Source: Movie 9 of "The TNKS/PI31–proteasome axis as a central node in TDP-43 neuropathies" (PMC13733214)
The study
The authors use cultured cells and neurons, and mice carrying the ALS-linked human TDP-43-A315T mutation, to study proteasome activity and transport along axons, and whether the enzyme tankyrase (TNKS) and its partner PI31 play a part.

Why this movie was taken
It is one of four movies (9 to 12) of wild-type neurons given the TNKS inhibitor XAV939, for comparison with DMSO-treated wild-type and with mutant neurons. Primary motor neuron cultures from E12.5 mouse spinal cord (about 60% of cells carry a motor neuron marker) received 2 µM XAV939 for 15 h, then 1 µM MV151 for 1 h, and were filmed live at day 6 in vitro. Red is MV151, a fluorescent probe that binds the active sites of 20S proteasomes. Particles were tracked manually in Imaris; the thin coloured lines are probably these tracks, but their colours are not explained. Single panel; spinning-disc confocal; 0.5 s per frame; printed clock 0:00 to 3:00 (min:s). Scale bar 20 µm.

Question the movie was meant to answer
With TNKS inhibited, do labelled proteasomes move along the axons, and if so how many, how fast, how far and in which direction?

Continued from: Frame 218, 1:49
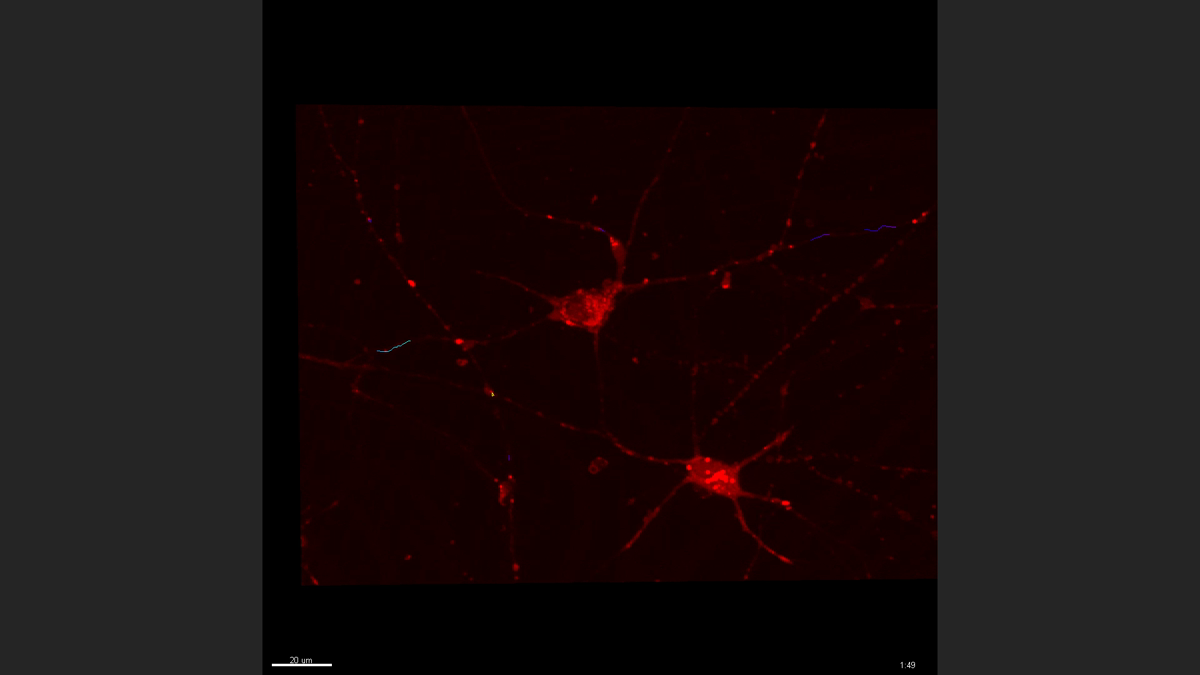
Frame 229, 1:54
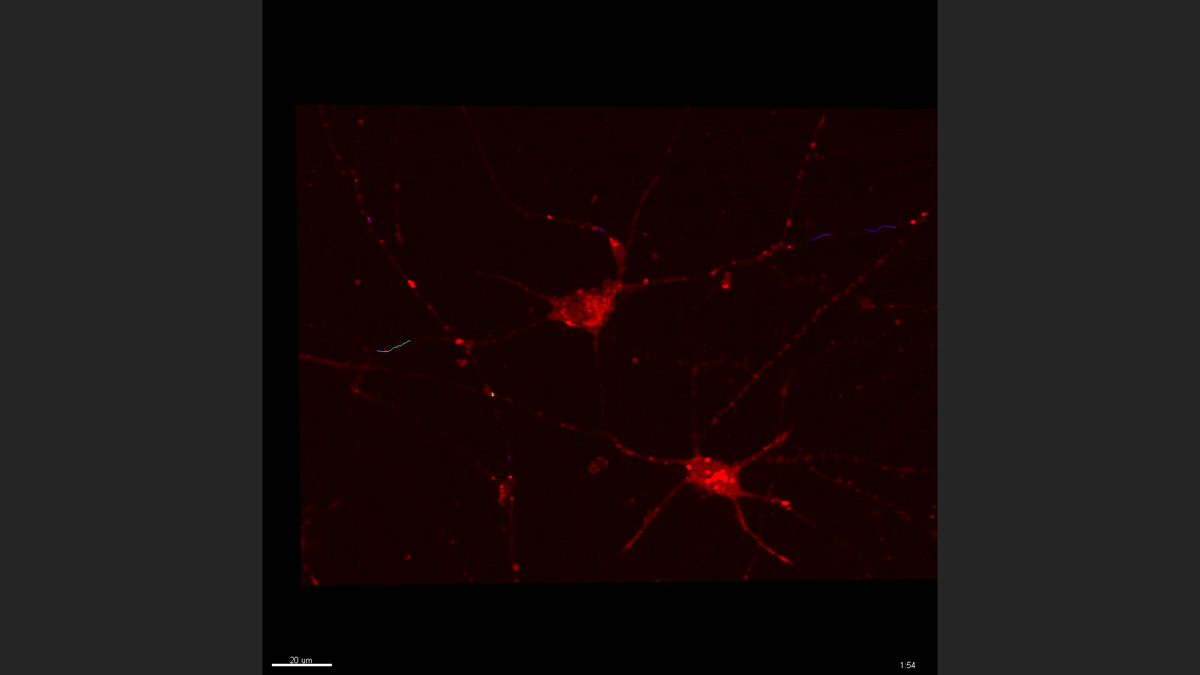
The leading cargo in the process toward the upper neuron keeps travelling. This proteasome-labelled spot advances about 2 µm toward the soma in five seconds, roughly 0.4 µm/s, while the bright spot it left behind stays put. The run that began by 1:48 is therefore sustained, and dynein is again the probable motor if this is an axon. The small spot that emerged from the crossing cluster also moves on, by about 1.5 µm, away from the crossing.

The large cluster in the long beaded process is still where its second short run ended, so the pause suspected at 1:49 is now better supported. At its earlier burst speed it should have moved roughly 1.5 to 2.5 µm, enough to see. Its last pause lasted about 8 s, so this one does not yet show whether the motor has merely disengaged or the cargo has been anchored again.

The bright crossing cluster and the pair of bright spots at the far end of the upper neuron's process shift by less than 1 µm. With TNKS inhibited, most clusters are stationary while a few keep moving; whether that differs from DMSO cannot be judged here.

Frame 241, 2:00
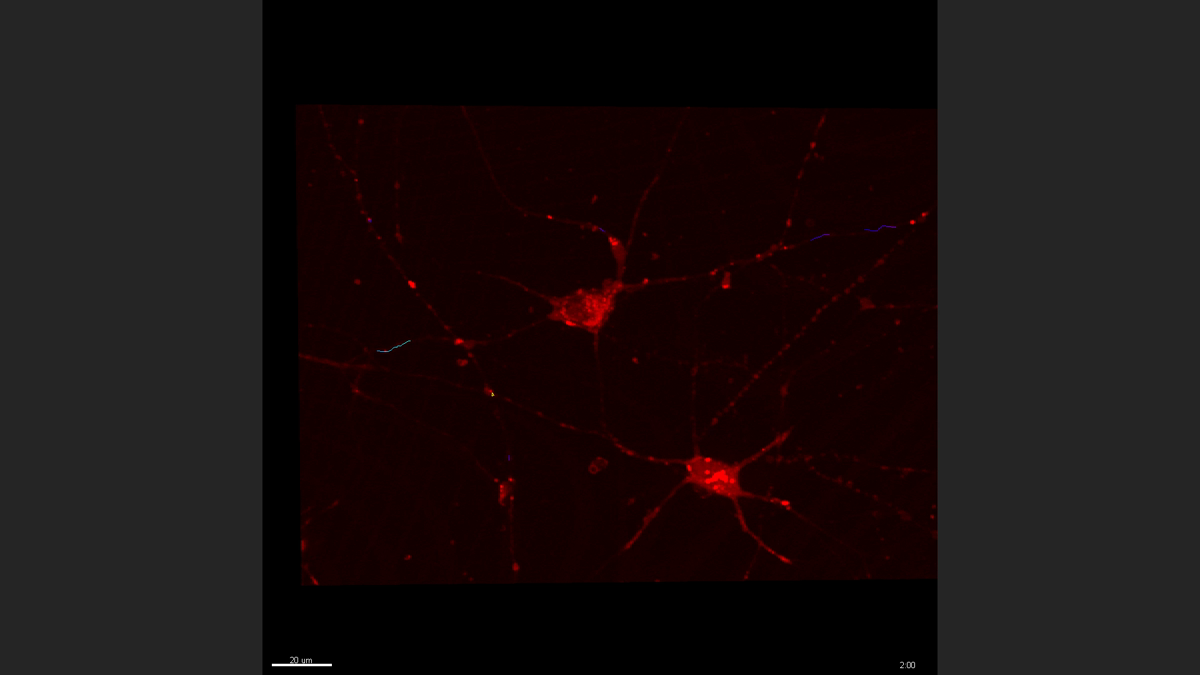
The leading cargo in the process toward the upper neuron continues its inward run. This proteasome-labelled spot advances about 2.5 µm in six seconds, roughly 0.4 µm/s, passing fixed clusters along the way. It has now held one direction since at least 1:48, as expected of a processive motor, probably dynein if this is an axon. The small spot that left the crossing moves another 1.5 µm along its neurite, at about 0.25 µm/s.

The large cluster in the long beaded process has stayed put for about 12 s since its second short run, longer than the roughly 8 s pause between its two runs. Its motor has probably disengaged, or is being held by an opposing motor or a tether. Since this cargo restarted after a long stop before, the pause does not show permanent anchoring.

The bright crossing cluster and the clusters in the descending neurite keep their positions. Sustained slow runs and long pauses thus coexist under TNKS inhibition, but this interval cannot show whether the inhibitor lengthens pauses.

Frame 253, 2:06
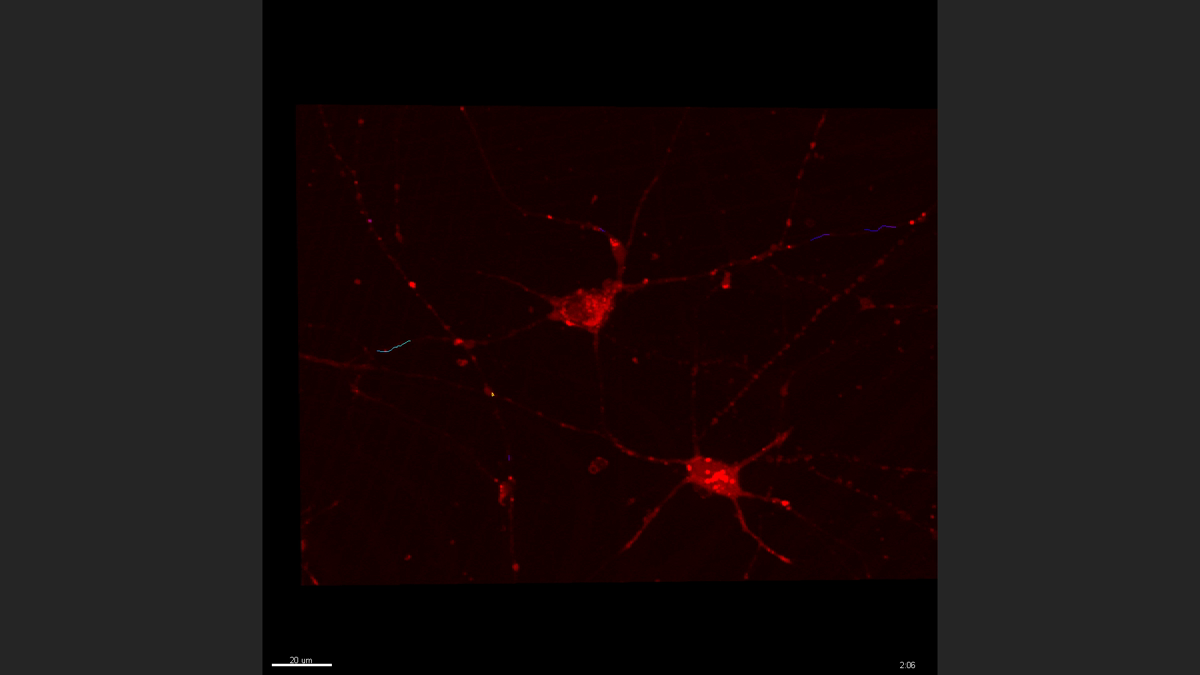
A proteasome-labelled spot may have just entered the long neurite that reaches the swelling beside the upper soma. It becomes distinct at the far end of this neurite, where the process leaves the field, about 2 s into the interval, and is still there at 2:06. If it was carried in from outside, that would be a step toward the upper neuron, retrograde if the neurite belongs to it. It shows no clear advance after appearing, so a parked cluster coming into focus is equally possible, and this cannot yet be counted as transport.

On the other side of that soma, the leading cargo continues inward but more slowly, about 1.5 µm in 6 s. The small spot that left the crossing advances a similar distance.

The large cluster in the long beaded process has now paused for about 18 s, more than twice its earlier pause between runs. Its slight rounding, without clear net displacement, fits local jitter on a tether or a disengaged motor. The faint spot on the track left of the crossing and most other clusters stay parked, so movement under TNKS inhibition remains sparse.

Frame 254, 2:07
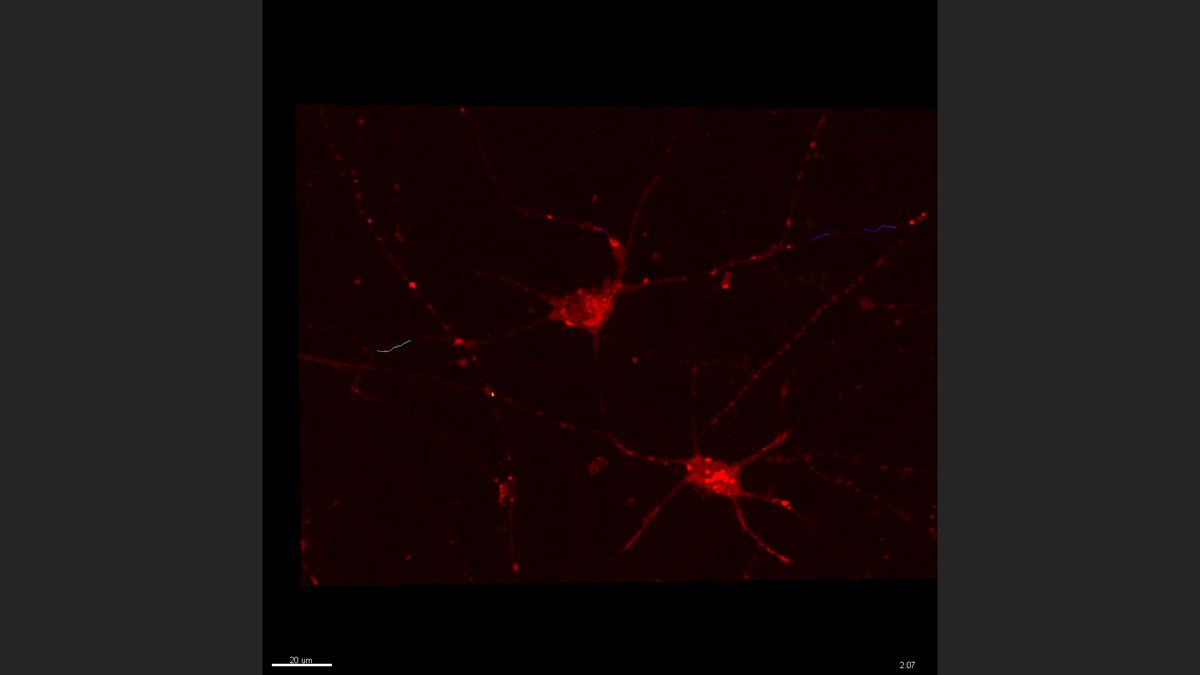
The labelled proteasomes make no resolvable move in this second. The large cluster in the long beaded process is still paused, now for about 19 s. The spot that appeared at the far end of the neurite leading to the swelling beside the upper soma remains there without a clear advance. Its persistence makes a momentary flicker less likely, but a cargo that arrived and stopped still cannot be told from a parked cluster that came into focus.

The faint spot on the track left of the crossing and the clusters at the crossing and in the descending neurite also hold their places. At the earlier run speed of about 0.5 µm/s, a cargo would move only about half a micron here, so slow movement, such as that of the leading cargo on the other side of the soma, could be missed. This interval therefore adds no evidence about whether TNKS inhibition changes pausing or transport.

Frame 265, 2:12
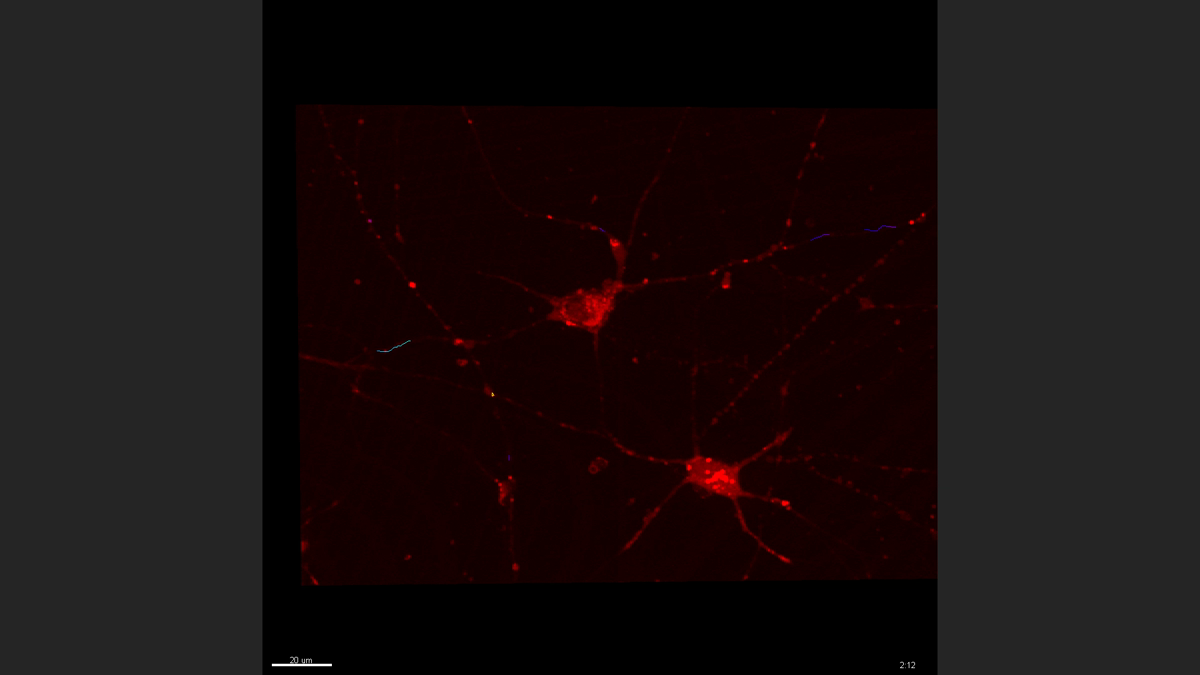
A cargo is now travelling inward along the long neurite that leads to the swelling beside the upper soma. The proteasome-labelled spot that appeared at its far end by 2:06 advances about 4 to 5 µm in 5 s, or roughly 0.8 to 0.9 µm/s, faster than most earlier runs. Neighbouring clusters stay put, so this is neither a focus change nor drift of the neurite. My earlier doubt about a parked cluster coming into focus therefore weakens: the spot was probably a cargo entering the field that paused before resuming. If the neurite is the upper neuron's axon, the run is retrograde and dynein the likely motor.

In the process extending from the other side of that soma, the leading cargo continues inward by about 3 µm, faster again at 0.5 to 0.6 µm/s. The small cargo that left the crossing creeps 1 to 2 µm farther. The large cluster in the beaded process stays paused, now for about 24 s. Fairly fast inward transport thus remains possible with TNKS inhibited, in a few cargoes.

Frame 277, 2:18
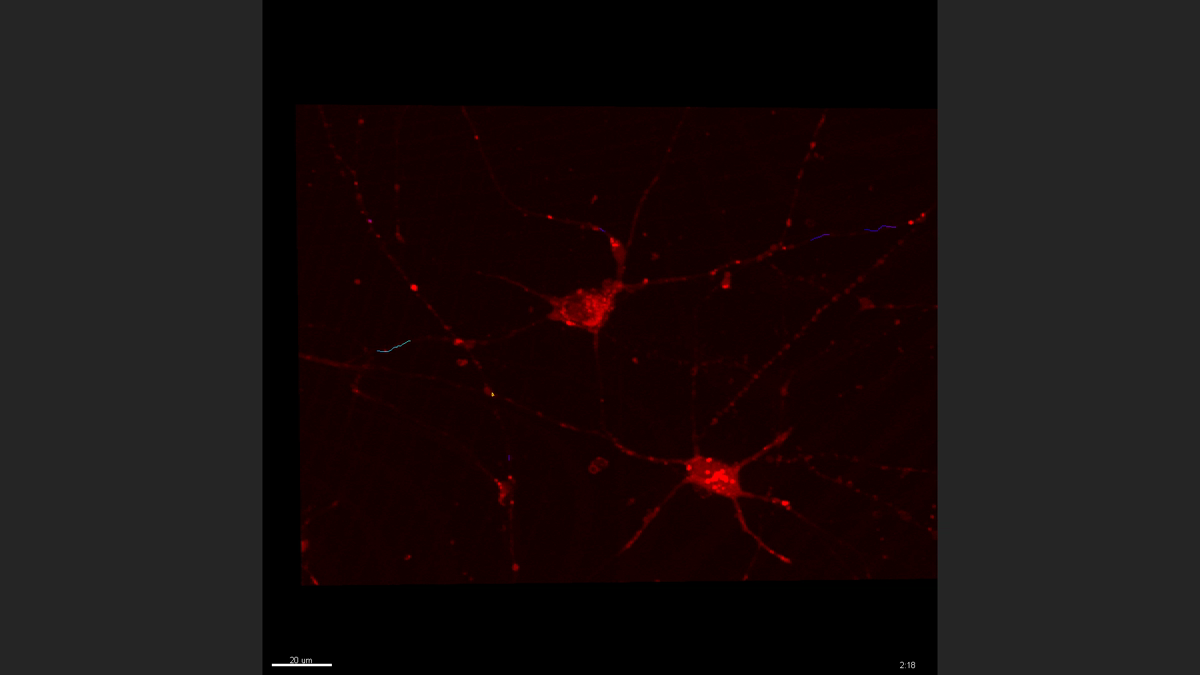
Three cargoes now move in the same few seconds. In the long neurite leading to the swelling beside the upper soma, the incoming proteasome-labelled cargo advances another 5 to 6 µm inward, keeping to about 0.9 µm/s. Two successive runs at that speed make motor-driven transport very likely, probably by dynein if this is the upper neuron's axon.

In the process on the other side of that soma, the leading cargo moves about 2.5 µm farther inward, so its run has now lasted at least 30 s at a slower, fairly steady rate. The large cluster in the beaded process also steps about 1 µm toward the crossing after a pause of roughly half a minute, its third short move in the same direction. That long pause was therefore reversible, though slight pulling of the neurite could contribute.

The small cargo that left the crossing has divided into two dim spots: one parks and the other moves 1 to 2 µm ahead. Two particles may have travelled together. Most other clusters stay parked. With TNKS inhibited, stopped cargoes can still restart.

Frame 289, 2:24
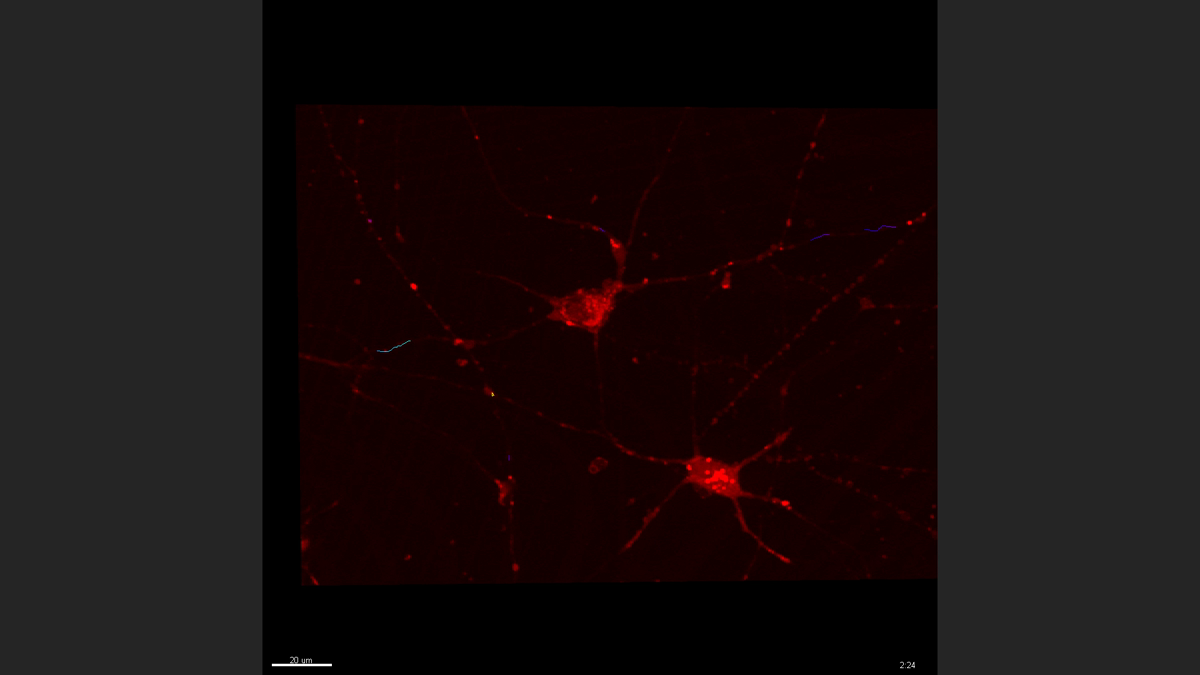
The fast inward cargo has paused. In the long neurite leading to the swelling beside the upper soma, the proteasome-labelled spot that had been running at about 0.9 µm/s stays where it was at 2:18, although another 6 s at that speed would have carried it about 5 µm. The cargo remains distinct, so it has stopped rather than left focus. Its motor may have detached or met a local obstacle or opposing motor, and these frames cannot say which.

In the process on the other side of that soma, by contrast, the leading cargo continues roughly 2 to 2.5 µm inward, about 0.4 µm/s, while clusters just ahead of it hold still. This prolonged, one-way movement resembles the earlier retrograde run there. Separate neurites thus start and stop cargo independently.

The large beaded-process cluster is parked again, as are most others. Under TNKS inhibition, inward movement persists but remains intermittent.

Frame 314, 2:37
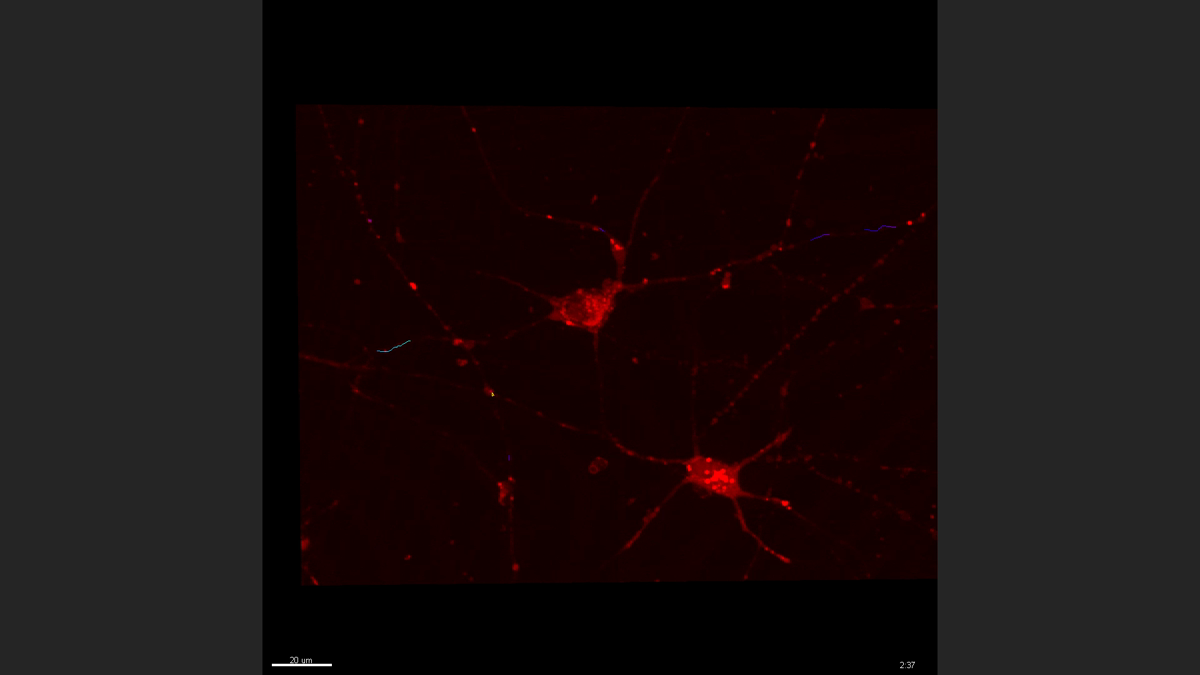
The paused cargo in the long neurite leading to the swelling beside the upper soma has reversed. The proteasome-labelled spot holds its place until about 2:33, then runs about 3 µm back outward by 2:37, close to 1 µm/s, while nearby clusters stay put. If this is the upper neuron's axon, that is an anterograde run, the clearest so far. The cargo therefore probably carries both kinesin and dynein, or exchanges them, although in a dendrite with mixed microtubules dynein alone could move it either way. The stop at 2:18 to 2:24 now looks like a pause before switching direction.

On the other side of the soma, the leading cargo advances about 4 µm inward, mostly in the first 6 s, then slows as it nears a stationary cluster. A local obstacle is possible. Beyond the crossing, the dim spot that had moved ahead of its partner runs about 4 µm farther by 2:30 and is then lost.

The large beaded-process cluster and most others stay parked. With TNKS inhibited, both directions of movement remain possible, in few cargoes.

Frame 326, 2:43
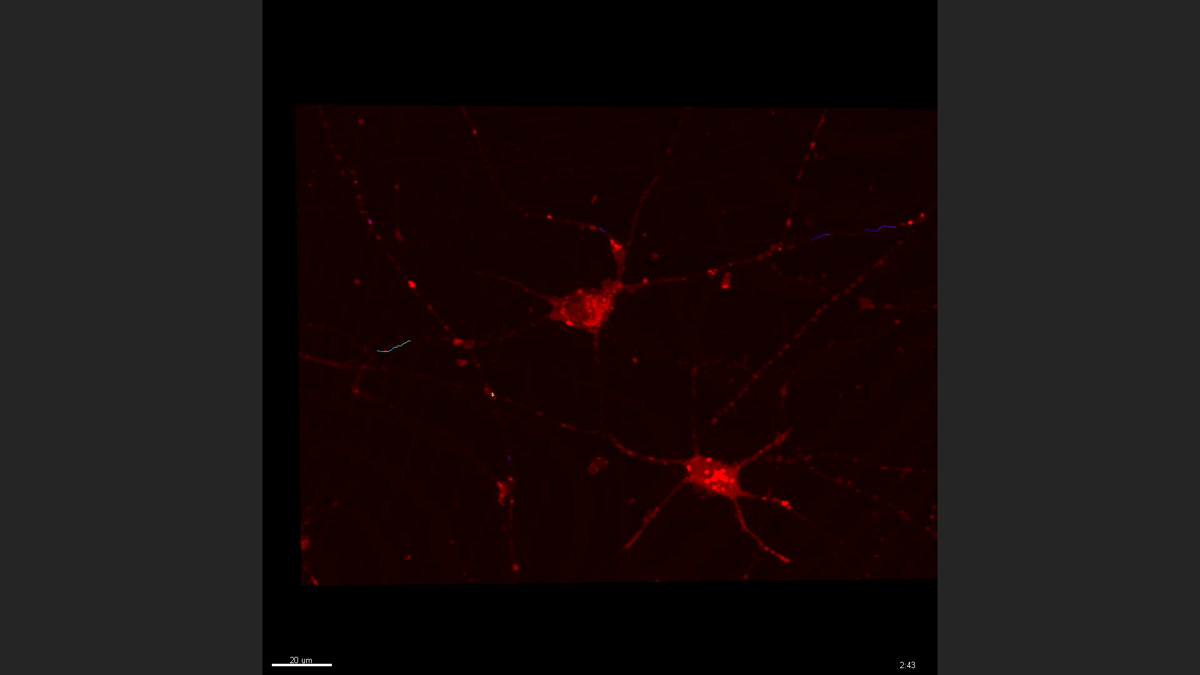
The inward cargo in the process on the far side of the upper soma has reached the stationary cluster and is passing it. The proteasome-labelled cargo lay about 2 µm short of the cluster at 2:37; at 2:43 a bright lobe sits about 1 µm on its soma-facing side. That is about 3 µm in 6 s, near 0.5 µm/s, so after slowing on approach the cargo did not dock. The cluster was at most a brief obstacle. An exchange of particles inside the overlapping signal would look the same.

The reversed cargo in the long neurite leading to the swelling makes little net progress. It goes slightly farther outward, steps about 2 µm back inward by 2:41, then begins to drift out again, ending less than 1 µm from its 2:37 place. Such short alternating moves fit opposing motors in near balance.

At the far end of the process, a dim spot has emerged on the soma side of the outer parked pair, possibly the cargo that reached them earlier. The large beaded-process cluster and most others stay parked. With TNKS inhibited, some cargoes pass obstacles while others hover; whether DMSO-treated cargoes behave differently cannot be judged here.

